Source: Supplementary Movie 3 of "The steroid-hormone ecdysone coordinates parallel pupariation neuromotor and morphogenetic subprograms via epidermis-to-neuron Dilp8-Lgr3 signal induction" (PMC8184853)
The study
At the end of the third larval instar, a fly larva stops wandering and reshapes its body into a puparium, the case in which it metamorphoses. The authors film this behaviour in single larvae and test what hormone and peptide signals do in it.

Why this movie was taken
It is part of the description of muscle activity and body movement during pupariation. One Drosophila melanogaster larva carries the calcium sensor GCaMP6f in its muscles (mhc»GCaMP; green, brighter when muscle calcium rises, as in contraction). It was filmed whole under blue light, probably in a small chamber with a Raspberry Pi camera. There is a single panel. The label reads 5X speed; such videos were usually recorded at 10 frames per second. No clock or scale bar is visible in the frames seen. The caption gives no genotype; the larva is probably a control, but this is unsure. Which end is the head is not labelled.

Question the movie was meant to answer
How do muscle calcium signal, body shape and position change over this part of pupariation, and where along the body?

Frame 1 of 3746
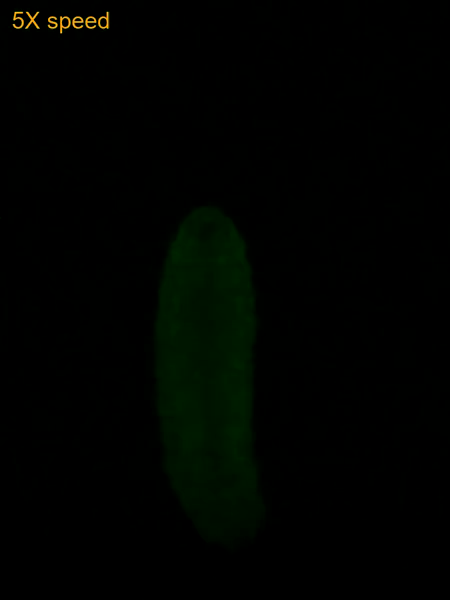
The body wall of this larva is a hydrostatic machine: segmentally repeated muscles attach to the inside of a flexible cuticle and squeeze a fluid-filled cavity. Motor neurons depolarise these muscles, calcium rises in the fibres, and they shorten; GCaMP6f in the muscles reports that rise. In a crawling larva, contraction travels from segment to segment as a peristaltic wave. At pupariation, a pulse of the steroid ecdysone is known to end wandering and set off a different motor programme, in which muscles shorten and widen the body while the cuticle becomes remodelled and then hardens, fixing the shape. The movie can show where and when muscles activate, and whether body shape and position follow.

At this moment the muscles are largely quiet. GCaMP is dim and fairly even along the trunk, with no bright segment or band that would mark a contraction. The signal is slightly stronger along the two flanks than along the midline, probably because more muscle lies in the light path there. The body is still long, roughly three times its width, and slightly bent near one end, so it has not taken the compact barrel form of a puparium. One end tapers smoothly, but head and tail cannot be assigned yet. A single frame cannot separate a pause between contractions from lasting inactivity.

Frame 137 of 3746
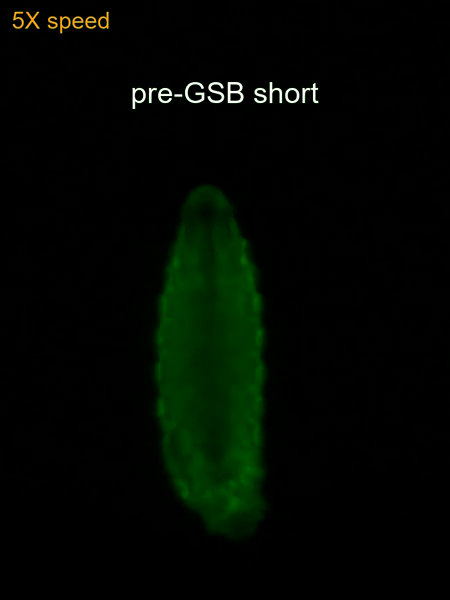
The larva is driving its body-wall muscles in separate bouts of whole-body contraction with rests between them, so the quiet seen earlier was a pause. GCaMP rose along the whole trunk, fell back to its resting level and stayed low for a while, then rose again now, so calcium is cleared and the fibres relax between bouts. Both active episodes carry the label "pre-GSB short", probably brief contractions preceding the glue expulsion and spreading behaviour known from this study.

In both bouts the two flanks brighten together in a segmental, scalloped pattern, the trunk widens by about a tenth, and the blunt end draws in slightly. This fits near-synchronous motor drive raising pressure in the body fluid; a very fast wave could be missed here. The tapered end, probably the head, is a rounded dome at first; it pushes out as the first bout fades and stays out through the rest, leaving the body about 4% longer. Tip extension can therefore outlast the trunk's calcium. No lasting shortening has yet appeared.

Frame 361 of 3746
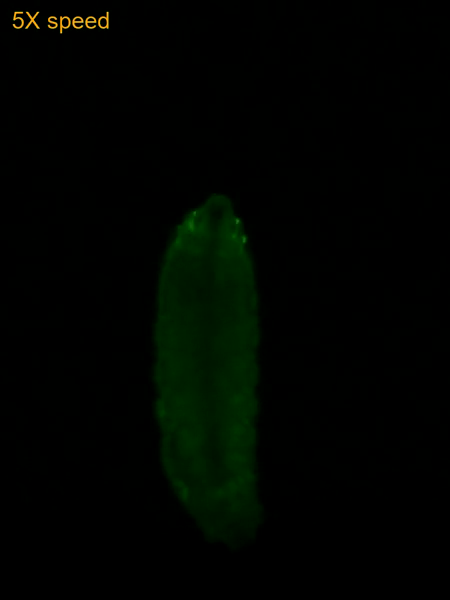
After the second whole-body bout, the larva moves its strongest muscle activity to the segments just behind the tapered end, over a weaker trunk activity that does not fully stop. As the bout fades, paired bright patches joined by a thin transverse line light up behind the tip, fade, then return and are strongest now. Trunk GCaMP meanwhile stays somewhat above its earlier resting level, and once rises moderately again without a label: the flanks become scalloped and the tip is pushed to its furthest point. The trunk then dims as the anterior patches brighten, so motor drive is probably shifting from trunk to front rather than sparing the trunk throughout.

The tip swings to one side, draws back into a rounded dome, then pokes out toward the other side with the trunk rise, before pulling back as the anterior bands brighten. This mobility strengthens the reading that it is the head. Trunk contraction would push fluid into it, and anterior contraction would pull it back. Anterior retraction belongs to pupariation, but this could also be ordinary head probing; the repeated re-extension means no retraction is fixed yet.

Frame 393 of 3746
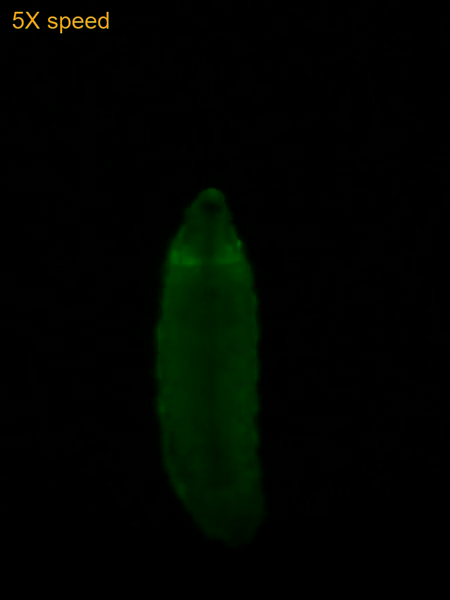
The larva fires another whole-body bout, then sends a peristaltic wave from tail toward head, so its motor circuits switch from broad co-activation to segment-by-segment drive. In this bout, again labelled "pre-GSB short", GCaMP rises along the trunk but most strongly in the posterior segments, while the front stays dimmer. The head end pushes out narrow and long as the tail draws in, probably because posterior contraction forces body fluid into the relaxed front. The earlier head retraction was therefore not held.

The calcium then narrows to paired bands across about two segments, which move through the trunk to just behind the head. Segments behind them dim, so each relaxes as the next contracts. The direction resembles forward crawling and supports the head assignment. The tail ends almost where it began and the head draws back as the wave arrives, so this wave gave little net movement, perhaps for lack of grip.

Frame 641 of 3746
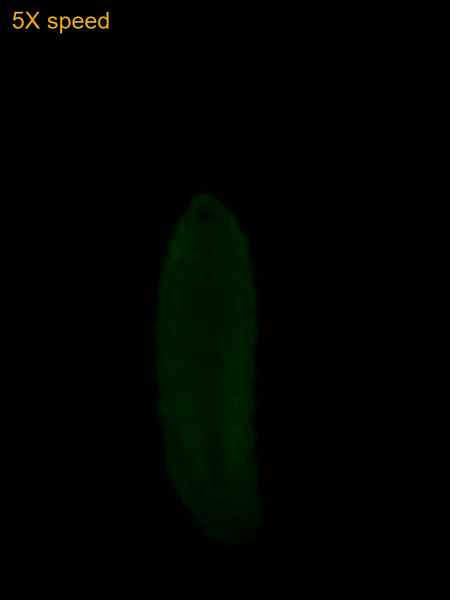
The larva fires a second complete forward wave, then swings its head from side to side and settles into the quietest muscle state of this interval. After the first wave fades, the head extends and bends to one side. GCaMP then rises near the tail, and paired bands run through the trunk to just behind the head in about 20 frames, each segment dimming as the next lights up. The tail draws in and slides back, and the head withdraws as the wave arrives. The wave matches the last one in direction, speed and lack of travel, and its equal left and right halves are what forward crawling uses (PMC3616270). The locomotor circuit is therefore still working, without moving the body.

The head next extends, sinks to a dome while small lateral spots light up, and extends again with a moderate, unlabelled rise of trunk calcium, now bending to the opposite side. In crawling larvae such sweeps come from unequal left-right contraction of anterior segments (PMC3156121), though no clear one-sided rise is visible here.

Now GCaMP is low along the whole body, the trunk is slightly narrower and the head is partly withdrawn. Falling trunk tone may have lowered fluid pressure. Lasting shortening is still not evident.

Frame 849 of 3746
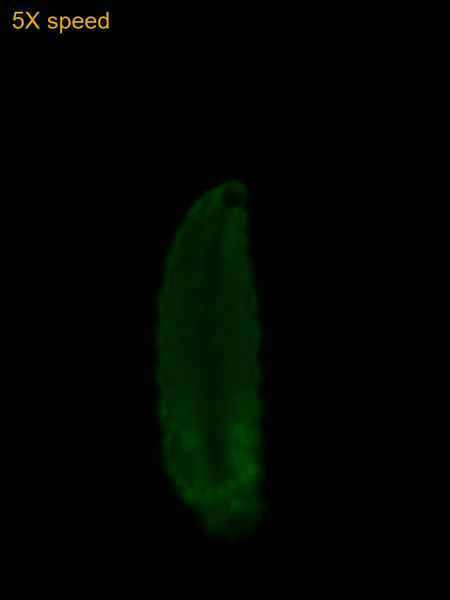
The larva alternates rest with strong muscle drive, and its head is withdrawn in two steps that point to both fluid pressure and active retractors. A further bout labelled "pre-GSB short" raises GCaMP along the whole trunk; the trunk widens by about a tenth, the tail draws in and the head pushes out narrow. Strips then light up behind the head and a star-shaped patch stays bright near the tail as the trunk dims. The head draws back gradually as calcium clears, as expected if pressure falls. Then, with the trunk nearly quiet, an oblique strip lights up on one side behind the head and the head suddenly drops into a rounded dome. Falling pressure alone would not explain that step, so an anterior retractor probably pulled it in. The dome then persists while GCaMP is very low.

The muscles then reactivate. Lateral spots flare beside the head, it re-emerges as trunk calcium rises moderately, and a paired band appears behind it without a visible passage through the trunk. The head bends to one side, where anterior signal looks brighter. Activity is now strongest in the posterior segments while the tail draws in, possibly the start of a forward wave. Lasting shortening is still absent.

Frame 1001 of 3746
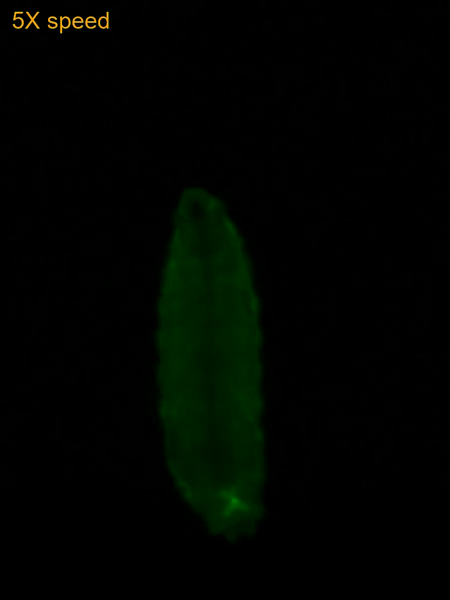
The larva completes a forward wave, rests, then fires another whole-body bout. The posterior activity of the last note narrows to paired bands that run through mid-trunk to just behind the head in about 20 frames, ending beside a thin transverse line. The tail is drawn in at the start and relaxes outward as the wave leaves it; the head draws back when the wave arrives. This is the third such wave, and again the larva stays in place.

Calcium then falls to a fairly low level, yet the head re-extends about as far as it later does in the bout and stays bent to one side. Low trunk tone therefore need not make the head sink; relaxed head retractors may matter as much. Moderate trunk tone returns between these events. In crawling larvae the lateral transverse muscles co-contract in all segments between waves (PMC10409504), which could explain such tone along scalloped flanks.

The head swings back as trunk calcium builds into a bout labelled "pre-GSB short", and is pushed out narrow. Now the trunk has dimmed and the head is blunter, but a small star-shaped patch near the tail is bright. It also outlasted the previous bout, so terminal muscles probably switch off later than the trunk. The trunk shows no lasting shortening.

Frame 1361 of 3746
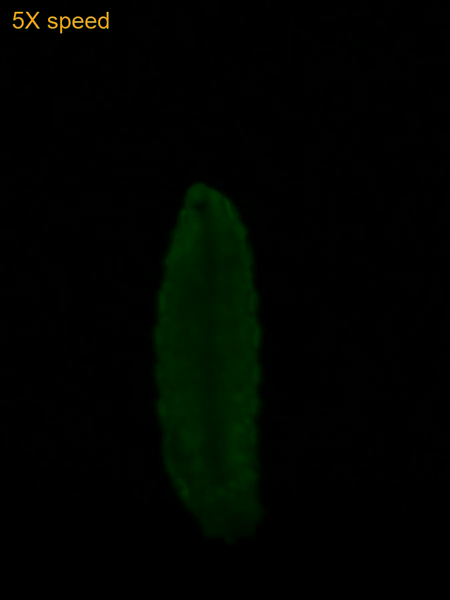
The larva rests with its head deeply drawn in, then sends two more complete forward waves, so its locomotor circuit still works between the labelled bouts. The tail patch disappears, trunk GCaMP falls to a very low level and the head sinks into a dome, leaving the body about a tenth shorter than in the bout. When trunk calcium first rises again the head stays sunken, so pressure does not always push it out; retractors may be holding it. Spots and a paired band then light up beside and behind the head, with no passage through the trunk, as the head begins to emerge.

Twice, paired block-like bands on either side of a dark midline then run from the posterior trunk to just behind the head. Each passage takes about 20 frames; the tail draws in and slides back, and the head withdraws as the band arrives. Between the two waves a weaker band appears only near the front, so some anterior contractions are probably local.

Afterwards the head extends with low to moderate trunk calcium, bending first one way, then the other. It remains out although trunk calcium is low, so head-retractor tone probably helps set its position. The larva has neither crawled nor lastingly shortened.

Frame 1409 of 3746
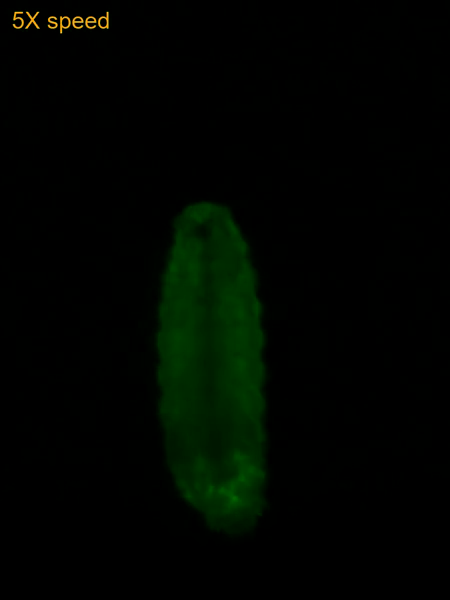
The larva fires a different kind of bout, the first labelled "pre-GSB long", in which whole-trunk contraction outlasts the push of the head and ends up pulling it in. GCaMP rises first along the flanks, then throughout the trunk and most brightly near the tail, while the front stays dim. During this phase the head extends narrow and the tail draws in slightly, as in earlier bouts, probably because trunk pressure drives fluid into relaxed anterior segments.

Drive then reaches the front. Paired longitudinal strips light up on either side of the midline behind the head, and the head draws back and broadens while trunk calcium stays high. These strips lie where head-retracting longitudinal muscles would act, which strengthens the retractor explanation.

Calcium now falls along the trunk but lingers in the posterior segments, perhaps from slower relaxation or renewed local drive. The body is about a tenth shorter than at full extension; whether this will last is unclear, since earlier retractions reversed.

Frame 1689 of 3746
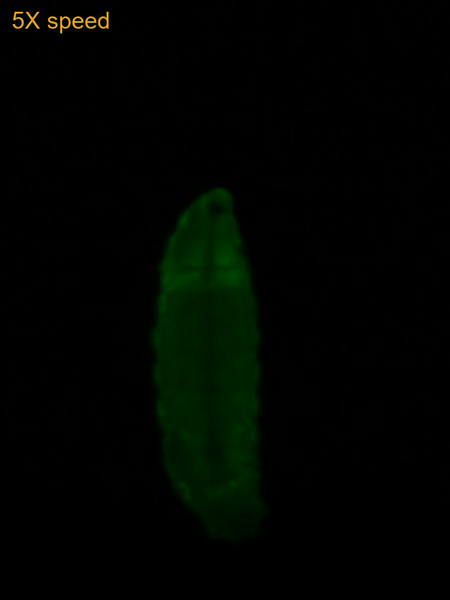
The long bout did not fix the body: its muscles relax, and the larva goes back to separate trunk rises, a forward wave and anterior contractions. GCaMP drops to a very low level along the whole body, including the lingering tail signal, while the tail relaxes outward and the head stays a rounded dome. Small lateral spots then light up beside the head and the head begins to extend, so the retraction was reversible.

Trunk calcium next rises moderately several times without a bout label. The strongest rise widens the trunk slightly and pushes the head far out and to one side, supporting a role for fluid pressure. Paired bands then run from mid-trunk to just behind the head, and the head withdraws as they arrive: another forward wave, so the long bout has not switched the locomotor pattern off. Lateral spots also flare while the head is a dome and the trunk is dim, so some anterior lateral muscles are probably driven separately.

Now paired blocks shine across about two segments behind the head, with a sharp rear edge against the dim trunk. The head is extended and bent to one side. No band passed through the trunk before them, so this is probably a local anterior contraction.

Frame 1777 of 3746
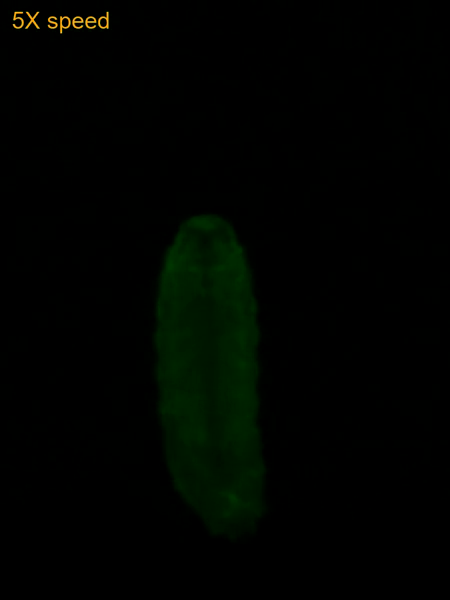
The larva repeats the "pre-GSB long" bout in the same order as before, so this looks like a structured motor programme that recruits the trunk first and the head retractors later. The paired anterior bands fade and the head straightens, while small lateral spots flare beside it. GCaMP then rises strongly through the middle and posterior trunk; the tail draws in and the head is pushed out narrow, its segments still dim.

Calcium next spreads forward into paired longitudinal strips converging on the head. The head pulls back and broadens while the trunk stays bright, strengthening the case for active retraction against body-fluid pressure.

Trunk calcium falls next, briefly leaving a bright patch near the tail as in the first long bout, probably from late local drive. Now nearly all muscle is dim, yet the head stays sunken, leaving the body about an eighth shorter than at full extension. Holding this posture therefore seems to need little activity, but the tail has relaxed outward and the earlier retraction reversed, so lasting shortening is unproven.

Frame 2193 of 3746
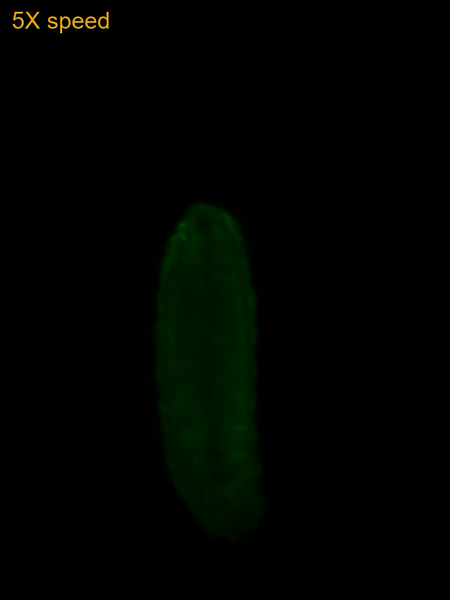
The second long bout also fails to fix the body: the head re-extends, and the larva returns to forward waves separated by rests, head bends and moderate trunk activity. Lateral spots flare first; the head then comes out with modest trunk calcium and bends to one side, then the other. A quieter spell follows with the head partly sunken and the lateral spots strong again.

Twice, paired bands then run from the posterior trunk to just behind the head in about 20 frames, as the tail draws in and returns and the head withdraws. Before each wave the segments behind the head are already lit, ending at a sharp rear boundary, so a local anterior contraction precedes it. These waves are the same tail-to-head pattern as before the long bouts, so the larva is interleaving two motor programmes, one synchronous and one segmental, rather than having replaced one with the other.

Between the waves the head makes its widest bend. Muscle on the inside of bends looks somewhat brighter, supporting unequal left-right drive, though crowding of shortened fibres could add to this. Now the trunk rests with the head rounded but less sunken than after the long bout. The tail is back in place, so there is still no crawling or fixed shortening.

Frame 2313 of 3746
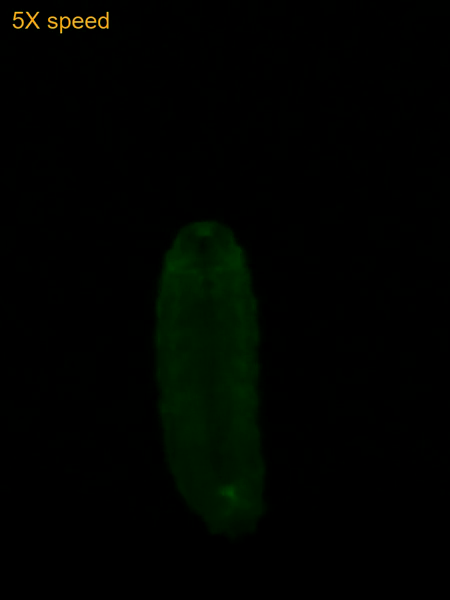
The larva runs a third "pre-GSB long" bout in the same order, strengthening the view that this is a stereotyped programme: trunk first, head retractors second. The trunk stays strongly active for about 75 frames, against about 35 and 50 in the first two, so the bouts are growing longer. GCaMP first rises through the middle and posterior trunk, which widens by about a tenth, while the dim front is squeezed out into a narrow cone.

Paired anterior strips then light up and the head pulls back, briefly forming a cap wider than the segment behind it, as if the retractors were folding the front inward. Signal next reaches the tip, which flattens. The trunk stays bright throughout, so the head is held in against high fluid pressure. Rounded, bright bulges along both flanks show that every trunk segment is engaged.

Calcium then falls everywhere, including near the tail, before a small star-shaped patch there lights up again on its own. Slow clearance would not make it re-brighten, so terminal muscles are probably driven separately. The trunk narrows, yet the head remains sunken, about a seventh shorter than at full extension. The quiet body is also slightly shorter than after the first two long bouts. Earlier retractions reversed, so this one may too.

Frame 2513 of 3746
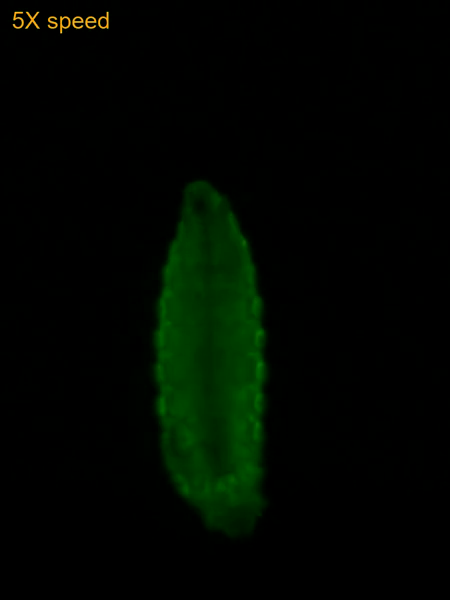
The third long bout also fails to fix the body: its muscles relax, the head re-extends, and the larva sends another forward wave before a new whole-trunk activation. GCaMP first falls to a very low level while the head stays sunken, so that posture again needs little muscle activity. Lateral spots and moderate trunk calcium then return and the head emerges as a narrow cone. Paired bands light up just behind the head more than once while the trunk is dim; no band passes through the trunk before them, so these are probably local anterior contractions.

The tail then draws in, the head reaches further out, and paired blocks run from the posterior segments through mid-trunk to just behind the head in about 20 frames. The head withdraws as they arrive. This is a forward wave, so the segmental programme survives between long bouts, although only one wave is seen in this gap, against two in the last.

Now GCaMP is high along the whole trunk, which is about a tenth wider than at rest, with scalloped flanks and dimmer ends. The head remains extended, so its retractors are probably not yet strongly driven. This resembles the early phase of a bout, but no label appears.

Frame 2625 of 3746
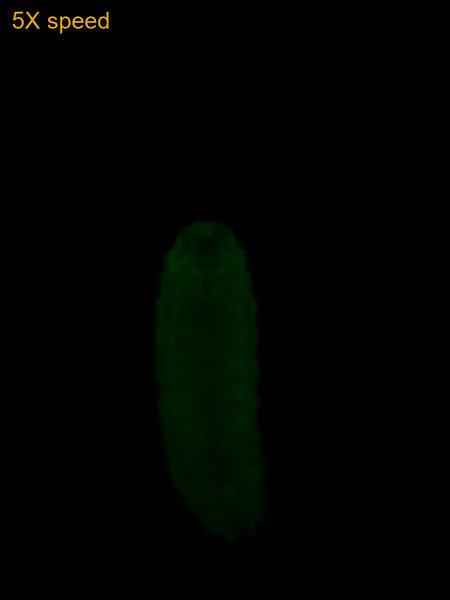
The whole-trunk activation of the last note was the start of a fourth "pre-GSB long" bout, and the larva again recruits the trunk before the front, so the programme is repeatable. GCaMP climbs steeply along the trunk, brightest in the side muscles of every segment, while the head segments lag and the tail draws in slightly.

Calcium then strengthens in the paired strips behind the head and reaches the tip, which flattens into a broad cap. The head sinks back steadily, and keeps sinking as trunk calcium falls while the tip is still bright. Late retractor activity working against falling fluid pressure would explain this, though passive recoil could add to it.

The tail patch flares again as the trunk goes quiet, supporting a separate, late terminal drive. Now muscle calcium is very low throughout, the trunk has narrowed and the tail has relaxed outward. The head remains a sunken dome, leaving the body about a tenth shorter than at the start, but three similar retractions reversed.

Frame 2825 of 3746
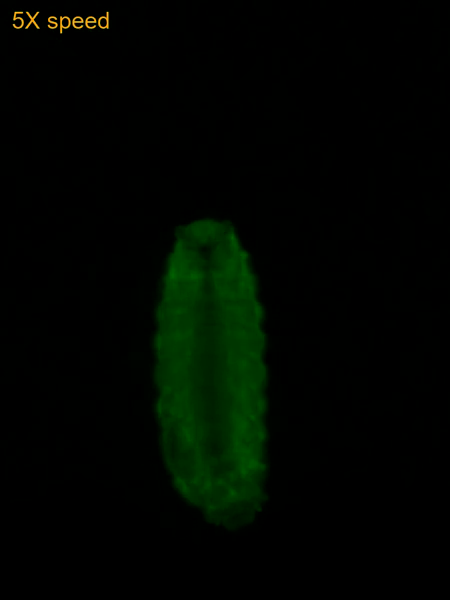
The larva runs a fifth "pre-GSB long" bout, and the previous retraction is undone first, so the fourth bout did not fix the body either. Small lateral spots light up on both sides of the head while the trunk is still quiet. The head then emerges as a narrow cone as trunk GCaMP rises moderately, so local anterior drive precedes trunk activation here. A paired patch with a sharp rear edge next lights up behind the head as the trunk dims, then fades.

Trunk calcium then climbs steeply, with strips reaching toward a still dim, extended head, and the tail draws in. The head next retracts into a broad, brighter cap with projecting corners, probably folded cuticle, while the trunk remains strongly active. This again fits late retractor recruitment.

Now trunk calcium is falling but not cleared: the trunk is still about a tenth wider than at rest and the tail remains drawn in, leaving the body about a tenth shorter than at full extension. That extension was itself about 5% shorter than in the third long bout, so the head is coming out less far. This bout followed the last sooner than earlier long bouts did, and no band travelled through the trunk between them, possibly a shift away from locomotor-like activity.

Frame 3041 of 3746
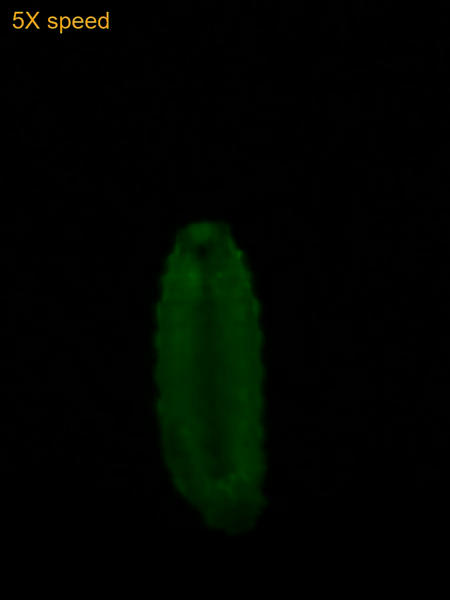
The larva lets go of the fifth retraction only in part, then repeats the trunk-then-head sequence. GCaMP falls to a very low level, after the star-shaped tail patch has flared once more; the tail relaxes outward and the head stays a sunken dome. A weak trunk rise follows, and the head comes out as a small cone. It stays out through the next quiet period, when only lateral spots beside it flare, again just before the trunk.

GCaMP then climbs through the whole trunk, which widens by about a tenth. A bright block marks the side of nearly every segment, probably lateral muscles seen edge-on, and a transverse line near the tail lights up while the trunk is still active. Now trunk calcium is falling, and the head has retracted into a brighter, flattened cap.

No bout label appears here, and the bout is weaker and shorter (about 40 frames against 70), but its order matches the long bouts. Again no travelling band is seen, supporting a shift from locomotor-like drive. Before this bout the body re-extends about 7% less than before the fifth and about 11% less than in the third. The larva is probably beginning to lose re-extension, through weaker trunk pressure, stronger retractor tone or a changing cuticle.

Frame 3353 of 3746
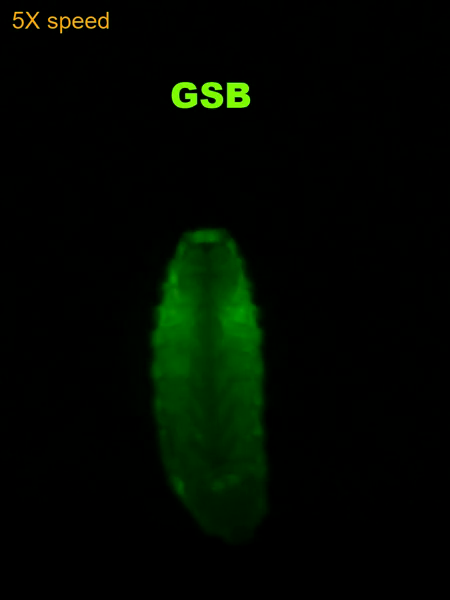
The larva changes motor programme: after one more whole-trunk bout and a long, nearly quiet spell, it drives the anterior trunk hardest, at the first "GSB" label, the glue expulsion and spreading behaviour itself. The unlabelled bout lights the whole trunk, with strips converging on the head and the tail drawn in, and is weaker than earlier ones. GCaMP then drops to a low level, and the head stays a dome throughout. The body is now at its shortest, about 8% shorter at rest than after the first long bout, mostly at the head end, so shortening has built up in small steps. Small oblique strips behind the head flicker meanwhile, first on one side and then on the other, perhaps head retractors pulsing.

Now GCaMP is brightest in paired blocks a few segments behind the head and fades toward the tail, reversing the posterior bias of some earlier bouts. The trunk is already about a tenth wider. A bright band crosses the flattened tip, while the tail stays relaxed outward. Strong anterior contraction probably raises pressure around the salivary glands, helping to expel glue; the glue itself is not visible here. Whether this activity is sustained or begins a wave toward the tail cannot yet be told.

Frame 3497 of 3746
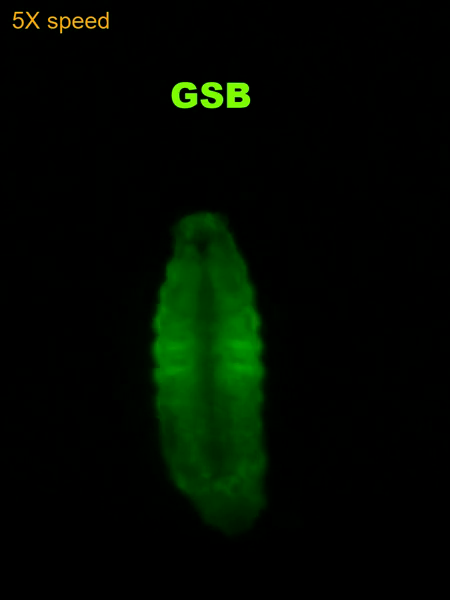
The larva turns the GSB label into rapid segmental contractions of the front two-thirds, then a long, strong contraction of the posterior half. Bright paired bands first shift from a few segments behind the head back to mid-trunk, a clear backward wave, the reverse of the earlier forward ones. Activity then jumps between front and mid-trunk several times, too fast here for every direction to be read, while the segments nearest the tail stay dim. The head stays flattened and withdrawn. Repeated anterior squeezing would press on the salivary glands: in other recordings of pupariation, most glue is released during 30–60 s of abdominal peristalsis that also spreads it (PMC11059401). No glue is visible here.

Next calcium rises along both flanks and peaks in the posterior half, where it holds for about 35 frames. The tail draws in, the trunk is widest, and the head is pushed out on a narrow neck, as expected if posterior contraction drives fluid forward. This reverses the anterior bias of the GSB onset.

Now the posterior half relaxes, the tail moves outward, and a paired band stands in mid-trunk, suggesting the start of a forward wave. The re-emerging head shows that the retraction built up before GSB was still not fixed.

